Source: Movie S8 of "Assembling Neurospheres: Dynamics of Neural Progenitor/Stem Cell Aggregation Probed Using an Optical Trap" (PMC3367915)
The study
The authors use an optical trap (1064 nm laser, 100x oil objective) to bring single neural progenitor/stem cells from adult rat hippocampus close to other cells or to neurospheres (floating clusters of these cells). They study contact through filopodia or through surface membranes, and test treatments that may affect it.

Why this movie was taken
It belongs to the tests with cytochalasin D, an inhibitor of actin polymerization, used at 0.1 µM (5 min for single cells). A single treated cell is held in the trap, brought to a filopodium on a neurosphere, kept there for some seconds, and the trap is then moved away. The white X marks the trap focus. Single panel, unstained, greyscale transmitted light; no fluorescent marker. The printed clock runs from 0.00 to 28.40 s over 356 frames (about 0.08 s per frame). Scale bar 10 µm. No label in the first or last frame identifies the neurosphere or the filopodium.

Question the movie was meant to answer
After cytochalasin D treatment, does a cell brought to a neurosphere's filopodium adhere to it, or not, when the trap is moved away?

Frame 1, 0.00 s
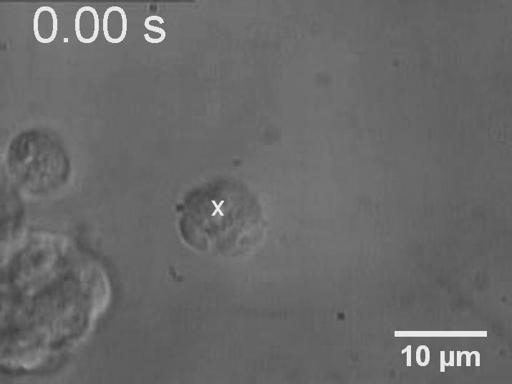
Neural progenitor/stem cells from the adult hippocampus grow in suspension as neurospheres, held together largely by cell-cell adhesion molecules such as cadherins, which in other cells are strengthened by coupling to cortical actin. Filopodia, thin protrusions normally stiffened by bundled actin, let a cell touch a neighbour before their bodies meet. Cytochalasin D caps the growing ends of actin filaments. In the study's stained cells 0.1 µM leaves cortical F-actin but is reported to remove it from filopodia (Movie S10). A filopodium could therefore persist as a protrusion with little actin core, and bind or pull poorly. The test is whether a treated cell brought to such a filopodium stays attached when the trap moves away.

At the start, the single cell is free and about 9 µm across, with the trap focus inside its outline. It is rounded, with a slightly lumpy margin, as expected of a suspended cell; that shape alone does not show a drug effect. The multicellular cluster at the edge of the field is probably the neurosphere used in the companion cytochalasin test (Movie S7), and the rounder cell beside it probably the one that stuck there by its membrane. Clear medium, roughly 8 µm wide, separates cluster and trapped cell. No filopodium can be resolved bridging it, though one could be too thin or out of focus, so there is no evidence of adhesion yet.

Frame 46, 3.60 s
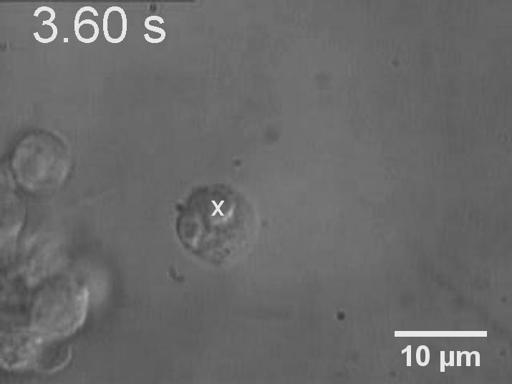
The treated cell is settling in the trap, still unattached. Within about 0.6 s it turns or shifts slightly around the focus, its outline becomes rounder, and a refractile structure comes to lie beside the trap centre; afterwards it stays put. The trap pulls hardest on material of higher refractive index, so this is probably passive reorientation under optical force, too quick to need actin remodelling.

The neurosphere seems to reorganise, but its cells are passing through focus while the trapped cell stays nearly sharp. By 3.6 s a different layer is in view, with individual rounded cells bulging from its surface, so the sphere is probably being moved in depth relative to the trap. At this level a very faint thin streak extends from between the cluster and its rounder neighbour toward the trapped cell. It could be the filopodium, previously out of focus, which would mean that some protrusions persist. It cannot be followed to the cell, and clear medium still separates the bodies.

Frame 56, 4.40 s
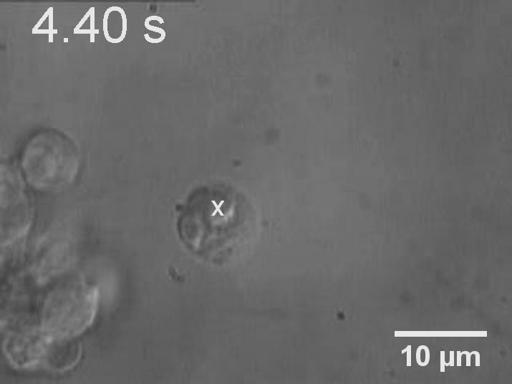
The operator is now starting the approach, and the neurosphere is carried passively toward the held cell. The sphere is almost still until about 4.1 s, then advances roughly 1 µm by 4.4 s. Its cluster and the rounder neighbour travel together with their spacing unchanged, while the treated cell stays at the trap focus. Active crawling or filopodial pulling would hardly move a whole sphere so fast and so uniformly, so the stage is probably being moved.

The trap holds the cell against the drag of the surrounding medium, probably under a piconewton at this speed. Its steadiness therefore says nothing yet about adhesion.

The faint streak noted earlier reappears weakly around 4.16 s but cannot be resolved at 4.4 s, so it remains only a candidate filopodium. The small dark bump at the cell's neurosphere-facing side is dirt in the optics, not membrane. Several micrometres of clear medium still separate the bodies, and contact is not demonstrated.

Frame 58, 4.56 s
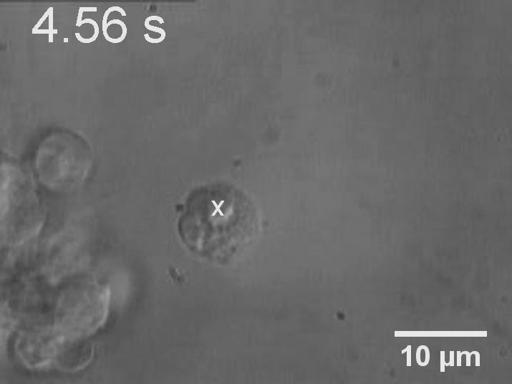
The neurosphere is being brought in faster, still as passive cargo. Its cluster and the rounder neighbour advance together by about 1.3 µm in 0.16 s, close to 8 µm/s and more than twice the earlier pace, with their spacing nearly unchanged. This is far faster than filopodial retraction or cell crawling in other systems, so it fits stage motion, and the cohesion shows only that the sphere's own contacts withstand this gentle flow.

The treated cell stays at the trap focus with almost no displacement. Drag on a cell this size is now probably about a piconewton, which the trap resists. Its internal granules look slightly rearranged, perhaps because the cell rolls a little or shifts in focus.

No filopodium can be resolved across the remaining 9–10 µm of medium, and adhesion is still untested.

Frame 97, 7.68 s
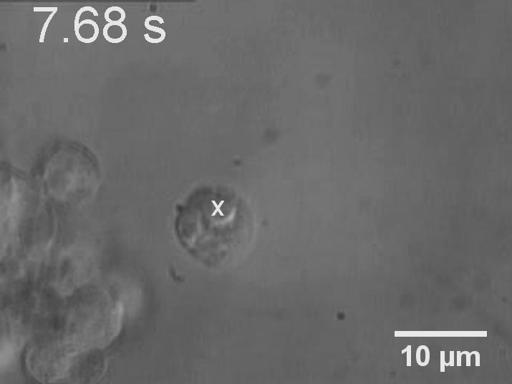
The operator has largely stopped the approach, so the treated cell rests in nearly still medium while the neurosphere waits about 8 µm away. The sphere advances almost another micrometre by 5.1 s and then hardly moves until about 7.2 s. By 7.68 s it has shifted about 1 µm or more sideways, and its rounded cells look softer or newly defined. This is probably a stage and focus adjustment to line up a filopodium, because the cluster and its rounder neighbour move together.

The trapped cell drifts slowly, by roughly 0.5 µm, toward the sphere and sideways, and the refractile structure beside the focus grows into a clear crescent. Passive turning of dense contents in the trap is the likeliest cause. A pull from an unseen filopodium cannot be excluded, but no continuous process can be followed to the cell, so adhesion remains untested.

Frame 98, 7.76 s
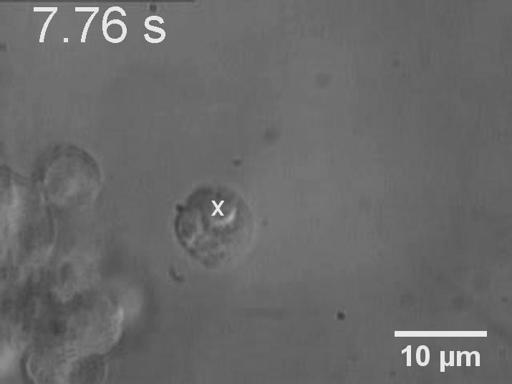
The neurosphere is still being adjusted relative to the held cell, and no biological response is visible in this 0.08 s. The rounder neighbour and some details within the cluster shift by roughly 0.4 µm in the same sideways direction as before. The neighbour's outline becomes clearer, while the upper border of a lower cell fades. Cells cannot reshape this way in under a tenth of a second, so the operator is probably moving the stage and focus together, bringing a different layer of the sphere into view.

The treated cell keeps its position, its rounded margin and the crescent beside the trap focus. If a filopodium tethered it tautly to the sphere, it might be tugged along; its stillness offers no sign of such a tether, but a slack one or a strong enough trap would look the same.

One refinement to the earlier 8 µm gap: it applies to the rounder neighbour, whereas a blurred, out-of-focus cell lower in the cluster lies nearer, about 6–7 µm away in projection. No filopodium is resolved, so adhesion remains untested.

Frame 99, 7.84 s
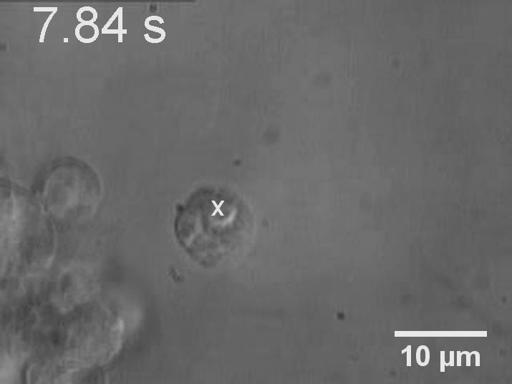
The neurosphere is being carried quickly sideways past the held cell, and its cells move together. The rounder neighbour, the cells lower in the cluster and a dark pocket between them all shift about 1.1–1.3 µm in 0.08 s, near 15 µm/s and faster than the main approach. No actin-driven movement is likely to carry a whole sphere at that speed, so this is almost certainly the stage. It brings the rounder neighbour more nearly level with the treated cell but barely narrows the gap. The operator may be aligning a protrusion beside that neighbour, whose border is now slightly crisper, probably from focus.

The treated cell stays put, with its crescent unchanged, so the trap resists roughly a piconewton of drag. This weakens my earlier use of its stillness: a filopodium from the neighbour would slacken slightly here, not tighten. No process can be followed across the medium, so adhesion is still untested.

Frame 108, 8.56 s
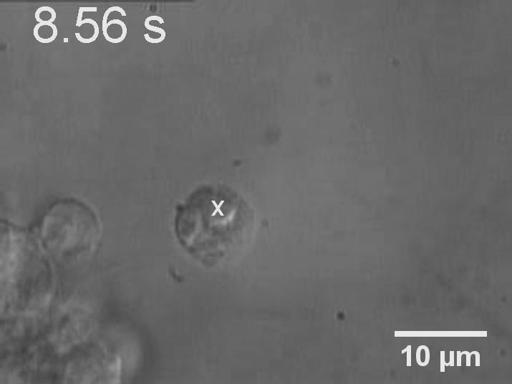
The operator finishes lining the neurosphere up with the held cell. The cluster and its rounder neighbour are carried together another 4–4.5 µm sideways, mostly by 8.32 s at about 6–10 µm/s, and then nearly stop. Their fixed spacing again fits stage motion, with the sphere's own junctions holding. The rounder neighbour is now roughly level with the treated cell, still about 8 µm away, while the blurred lower cell has moved off, so the neighbour is now the closer one.

As the motion slows, a very faint thin streak becomes visible again, running from the cleft between cluster and neighbour toward the treated cell's lower side. Its return from the same cleft strengthens the case for a filopodium, which the alignment was probably meant to reach. Its tip cannot be followed to the cell.

The treated cell stays in place. Its crescent softens slightly, probably through a small roll or focus shift. Contact is not shown, and adhesion remains untested.

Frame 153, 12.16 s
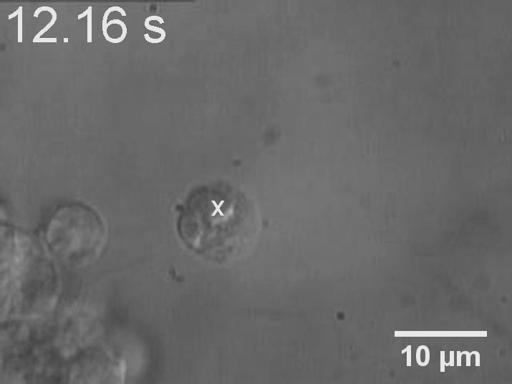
The treated cell is now being held almost still beside what is probably the filopodium. The faint streak noted earlier is visible repeatedly through this interval. By 12.16 s it reads as a nearly straight process, roughly 7–8 µm long, running from below the rounder neighbour toward the treated cell's lower, sphere-facing margin. Its straightness and persistence do not show that an actin core remains: cells stained after the same drug dose are reported to lack F-actin in their filopodia (Movie S10). It could be a filopodium that kept its shape with little actin, or a thin membrane tether. Better focus, rather than growth, probably explains its clarity, since earlier glimpses already showed much of its length.

The neurosphere shifts about 0.7 µm as a unit, much of it between 9.1 and 9.8 s, probably by stage adjustment. The treated cell moves about 0.4 µm, mostly sideways and only slightly away from the sphere, and rounds slightly, which fits a roll in the trap. Nothing suggests that the filopodium is pulling it inward. The process fades 1–3 µm short of the cell, so contact is not shown, and only moving them apart will test adhesion.

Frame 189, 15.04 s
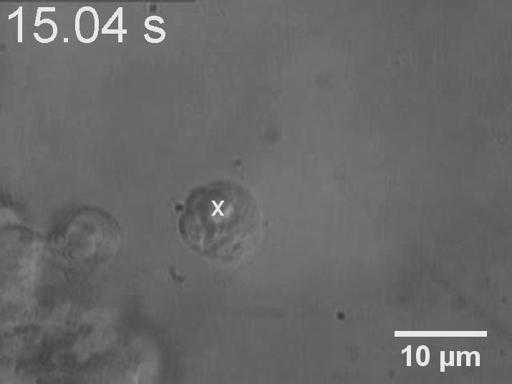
For about 2.4 s the treated cell and the probable filopodium sit side by side with almost no change, and then the operator brings the neurosphere closer. Until 14.56 s the process remains faintly visible below the rounder neighbour, with no clear growth, retraction or bending. This fits a protrusion whose actin can no longer grow, though an untreated filopodium might also change little in so short a time.

By 15.04 s the cluster and its neighbour have shifted together by 1.5–2 µm toward the cell and slightly sideways, narrowing the gap to roughly 6.5 µm. Moving so far within half a second, they are probably carried by the stage rather than pulled by the filopodium. The sphere's details blur and the process is lost, probably through motion or a change of focal plane rather than retraction.

The cell's crescent shrinks, its granules rearrange and it yields 0.3–0.4 µm away from the sphere. This begins as the stage starts to move, so drag with a roll or depth change is the simplest cause. A push from the filopodium's tip is possible, but contact remains unproven.

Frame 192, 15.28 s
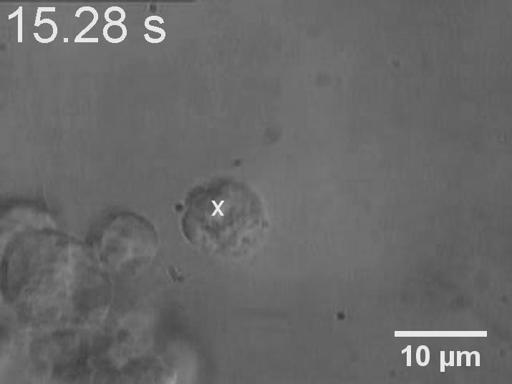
The operator is now driving the neurosphere rapidly toward the held cell, closing the gap between the treated cell and the rounder neighbour from about 6.5 to under 3 µm. The cluster and neighbour travel together about 4 µm in 0.24 s, near 17 µm/s on average though unevenly, which again points to the stage and not to retraction of a filopodium.

The treated cell yields slightly, by about 0.3–0.5 µm away from the sphere, as its inner crescent fades and granules lower in the cell become clearer. Drag from medium moving with the stage, probably just over a piconewton, could push and roll it this way. A push from the filopodium is possible, but an inward pull is not seen.

The 7–8 µm process cannot be followed now. If it is intact, it should reach past or beneath the cell, or be bent against it. Another hair-like line appears on the cluster's upper cell as its borders sharpen, perhaps a second filopodium coming into focus. The bodies remain apart, so adhesion is untested.

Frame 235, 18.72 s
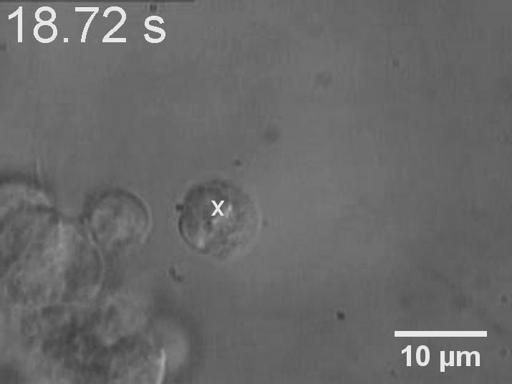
The treated cell is now held close to the neurosphere, giving any filopodium time to bind. The rounder neighbour comes to about 2.4 µm from it, then backs off by about 1 µm between 16.1 and 16.8 s and stays a little over 3 µm away. The cell slips back about 0.5 µm toward the sphere by 15.84 s, and its refractile contents reappear beside the trap focus. It recovers while the sphere is still close, so the earlier displacement was more likely drag, relieved by the trap, than a sustained push from a bent filopodium.

The target process can be seen again, faintly, below the neighbour from 15.5 s and more clearly around 17–18 s. It is still nearly straight and points past the treated cell's lower margin, with about 2 µm or more of medium between them, so it has probably not touched yet. After 18.16 s the sphere moves about 2 µm sideways as a unit, probably with the stage and in the direction that closes this distance. The treated cell shifts only about 0.3 µm with it.

The hair-like line on the upper cell persists and travels with that cell, which suggests a second filopodium, but it points away from the trapped cell. Withdrawal has not yet tested adhesion.

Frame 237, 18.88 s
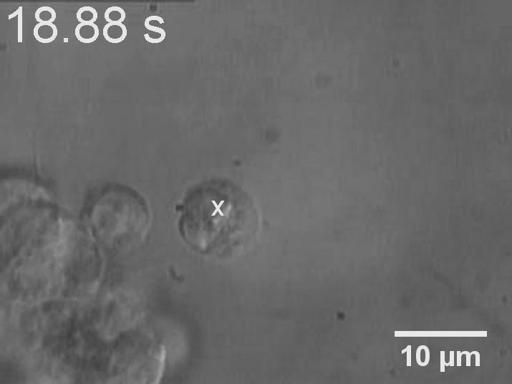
The neurosphere is still being carried sideways past the held cell, continuing the repositioning that began after 18.16 s. The cluster and its rounder neighbour move together by about 0.5 µm in 0.16 s, roughly 3 µm/s, while the gap between the neighbour and the treated cell stays near 3 µm. Stage motion fits this best, because a filopodium pulling on the trapped cell would narrow the gap. The neighbour's lower border softens and its upper rim broadens, probably through a small focus change.

The treated cell is not carried along. Its refractile contents and lower margin change only slightly, consistent with a small roll or focus shift in the trap. A taut attachment should have dragged or turned it with the sphere, but the step is too small to exclude a slack filopodium or one that pivots. The second hair-like process keeps moving with its own cell, whereas the target process cannot be followed to the treated cell. Adhesion therefore remains untested until the two are separated.

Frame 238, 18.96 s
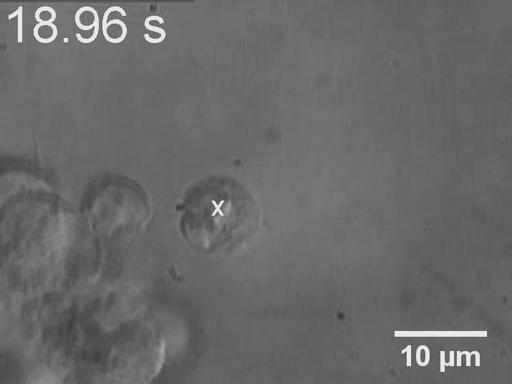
The neurosphere's sideways movement past the held cell speeds up. The rounder neighbour and much of the cluster shift about 0.6–1 µm in 0.08 s, near 10 µm/s. Their borders soften unevenly and the neighbour's upper rim broadens, probably through motion and refocusing. This speed again points to the stage, with the sphere's own contacts holding it together.

The treated cell stays around the trap focus, although its upper margin and granules may move by up to about 0.3 µm in the same direction. Drag of roughly a piconewton, or a small roll, would explain this; a filopodial push or pull could look similar, so it is not evidence of attachment. The gap to the neighbour remains near 3 µm and no process can be followed across it. The second hair-like process still travels with its own cell, though it is fainter. Adhesion remains untested.

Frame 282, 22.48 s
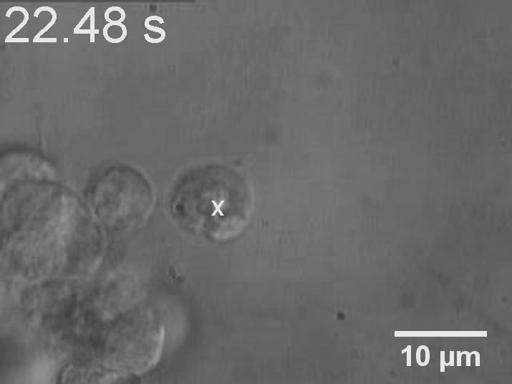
The sideways move brings the probable filopodium up to the treated cell. From just after 19 s a thin process runs from the cleft below the rounder neighbour to the cell's lower margin and can be followed there repeatedly through the interval. It lies flatter than before, its outer part about 1.3 µm off its earlier straight course, as though pressed against the cell. This looks like contact, although a process passing just above or below the cell would look similar.

The sphere finishes moving by about 19.5 s and stays put, while the cell keeps drifting. It first moves sideways, about 1 µm by 20.7 s, in the direction the process was swept; after about 21 s it also moves 1 µm toward the neighbour, so the gap falls from about 3 to 2 µm. Its refractile contents swing to the other side of its lower half as its centre crosses the trap focus. Slow rolling in the trap is probably the main cause, perhaps started by the process pushing.

Active pulling is less likely. In neuronal growth cones a single filopodium exerts at most about 3 pN, and none without actin polymerization (PMC2034605). Only withdrawal will show whether the contact holds.

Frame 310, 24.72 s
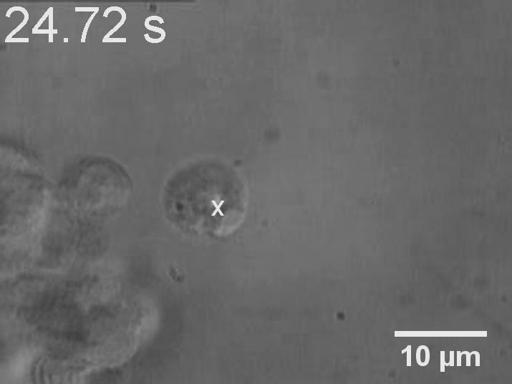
The operator first leaves the treated cell against the probable filopodium, then begins the withdrawal that tests adhesion. Until about 24.4 s neither moves appreciably, so the cell's earlier drift has stopped. That fits a roll settling into trap equilibrium better than continuing filopodial retraction. During this pause the process remains faintly visible from below the rounder neighbour to the treated cell's lower margin. With the time since just after 19 s, that makes roughly 5 s of apparent contact, although overlap at a different depth is not excluded.

By 24.72 s the sphere has moved back at least 2 µm as a unit, reaching more than 10 µm/s, and a different layer is in focus. The treated cell follows only about 0.4 µm, so the gap to the neighbour widens from roughly 2 to 3.5 µm. Drag from medium moving with the stage could displace it this far, as in the fast approach, but a stretched filopodium would pull the same way. If drag is responsible, the cell should return toward its resting position when the stage slows; a persistent tether would keep it displaced.

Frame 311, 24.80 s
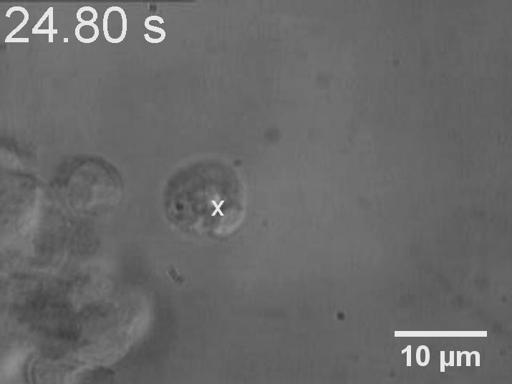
The withdrawal is under way, and the treated cell is not following the neurosphere. The rounder neighbour retreats about 0.9 µm in 0.08 s, near 11 µm/s, and the rest of the cluster recedes with it, so the stage is probably carrying the whole sphere. The held cell's outline shifts only about 0.2 µm in the same direction, and its gap to the neighbour widens from about 3.5 to 4.5 µm.

The cell now sits about 0.6 µm from its resting place. That fits drag of about a piconewton balanced by the trap. An elastic filopodium already under tension should pull harder as it lengthens, so the small added step weakens the tether explanation. A membrane tether is also unlikely: tethers drawn from neurons and astrocytes pull steadily with about 14–33 pN (PMC3701085), which should displace the cell far more. A slack process is not excluded.

The neighbour's outline looks more complete, probably through refocusing, and no process can be followed all the way across the gap. Whether the cell recovers when the stage slows remains the clearer test.

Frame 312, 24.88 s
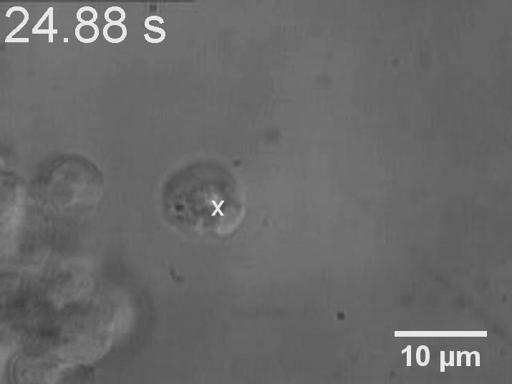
The neurosphere's withdrawal has accelerated, and the treated cell still stays behind. The rounder neighbour and the lower cluster each recede about 2 µm in 0.08 s, near 25 µm/s, so the stage is probably carrying the whole sphere while its own contacts hold. The gap to the neighbour widens from about 4.5 to 6.5 µm.

The held cell's outline shifts by 0.2 µm at most, bringing it about 0.7 µm from its resting place. Drag has probably risen to about 2 pN. The displacement has nearly doubled since 24.72 s, when the sphere moved at about half this speed, so drag against the trap accounts for it reasonably well without a tether. A filopodium stretched by the whole 4–5 µm of added separation should have pulled harder, so firm adhesion looks less likely.

The probable filopodium was 7–8 µm long, however, so it could still span this gap without being taut, and none can be followed across it.

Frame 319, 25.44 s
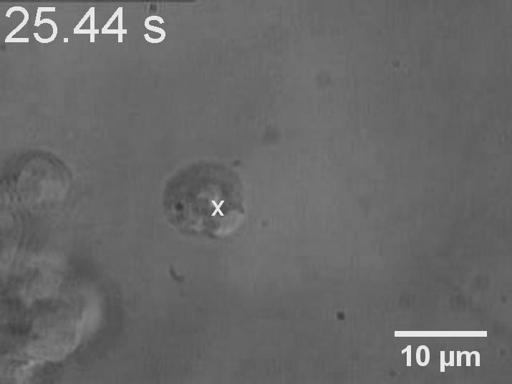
The treated cell now behaves as though nothing holds it to the neurosphere. The withdrawal slows to about 4 µm/s by 25.04 s and nearly pauses by 25.28 s; meanwhile the cell slips about 0.5 µm away from the sphere, to within about 0.1 µm of its resting position. When the sphere jumps back another 1 µm or so in the last 0.08 s, the cell shifts toward it again by about 0.5 µm. Displacement that comes and goes with speed fits fluid drag against the trap, whereas a stretched filopodium or constant-force tether should have kept pulling as the gap widened from 6.5 to about 10 µm.

Between these fast phases, the faint process reappears below the rounder neighbour and travels with the sphere. Its visible end is now about 4 µm short of the cell whose margin it appeared to touch, so the two have parted. The process stays flatter than on the approach, so a change in its angle, and not only pressing against the cell, probably contributed to its bent look. It probably touched without binding firmly, though a weak bond that broke early is possible.

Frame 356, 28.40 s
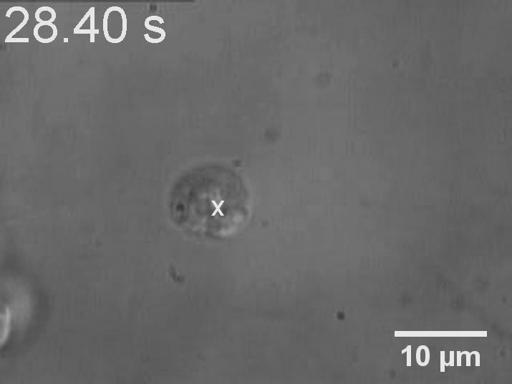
The treated cell ends the test in the trap with no visible sign of attachment to the neurosphere. Between 25.44 and 25.92 s the sphere is carried back another 9 µm or so, near 18 µm/s, taking the rounder neighbour out of view. The cell is dragged and rolled about 1 µm further toward it, reaching about 1.6 µm from its resting place, and a rounded refractile structure appears beside the focus, suggesting a turn or depth change.

When the sphere stops, the cell recovers about 0.5 µm within 0.3 s, as expected of released drag. It then pauses and drifts back about 1 µm, mostly after 26.9 s, as its refractile contents turn again, which fits slow rolling. It ends where it rested before the withdrawal. A weak membrane tether that yielded gradually is unlikely.

The neighbour must now be over 16 µm away, about twice the filopodium's visible length, and no process crosses the medium. Cells that did adhere in the same study were pulled out of the trap by the sphere (Movies S3 and S7). Adhesion, if it formed here, did not hold. That fits filopodial binding weakened by cytochalasin D, but contact is seen only in projection and this movie has no untreated comparison.

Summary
Neural progenitor cells in neurospheres are held together by cell-cell contacts, while filopodia can reach cells beyond them. Here the trap holds one cytochalasin-treated cell while the stage probably carries a neurosphere toward and away from it. Between about 4 and 8.5 s the sphere is approached and lined up. A faint process 7–8 µm long, probably the target filopodium, is clear at 12.16 s but ends short of the cell. The sphere is driven closer by 15.28 s, yet around 17–18 s the process still points past the cell's lower margin. A sideways move near 19 s brings the process up to that margin, where it stays in apparent contact for about 5 s. The cell drifts and rolls meanwhile, and the bodies come to within about 2 µm by 22.48 s. Withdrawal begins after 24.4 s; the sphere and its process leave while the cell stays trapped. By 28.40 s the cell is back where it rested before withdrawal, so its earlier drift is better explained by a new trap equilibrium than by a lasting pull.

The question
The treated cell does not stay attached. From 24.72 to 24.88 s the gap to the rounder neighbour widens from about 3.5 to 6.5 µm with little following by the cell. When the stage nearly pauses at 25.28 s the cell is within about 0.1 µm of rest, and the process ends about 4 µm short of it. At 28.40 s the neurosphere is mostly out of view and the cell remains in the trap. In the same study, an untreated cell that bound a sphere through a filopodium (Movie S3) and a treated cell that bound by its membrane (Movie S7) were both carried out of the trap, so adhesion would have been visible. Two limits remain. The contact is seen in projection, so a near miss in depth or a weak bond that broke early is possible, and one trial without a matched untreated cell cannot by itself prove that cytochalasin D is the cause.

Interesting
First, thin processes persist on the sphere: the target (12.16 s) and a hair-like one on the upper cell (15.28 and 22.48 s). The same sphere probably appears in Movie S7, also a cytochalasin test, while stained treated cells are reported to lack F-actin in filopodia (Movie S10). These processes may keep their shape with little actin and so bind poorly (moderately sure). Live actin labelling during the trap test would tell.

Second, the rounder neighbour is probably the cell that stuck by its membrane in Movie S7, and it keeps its place through moves near 25 µm/s. Membrane contact may therefore resist at least piconewton loads where the filopodium did not hold (fairly sure of the cohesion, moderately sure of the identity). Pulling it with a calibrated force, with and without cadherin blocking, would test this.

Third, the treated cell's refractile contents move relative to the focus and end in a similar arrangement and position at 22.48 and 28.40 s. Dense contents may set a preferred trap orientation, and the process may have nudged the cell into it (a guess). Labelling the nucleus and tracking untreated cells trapped alone would test it.

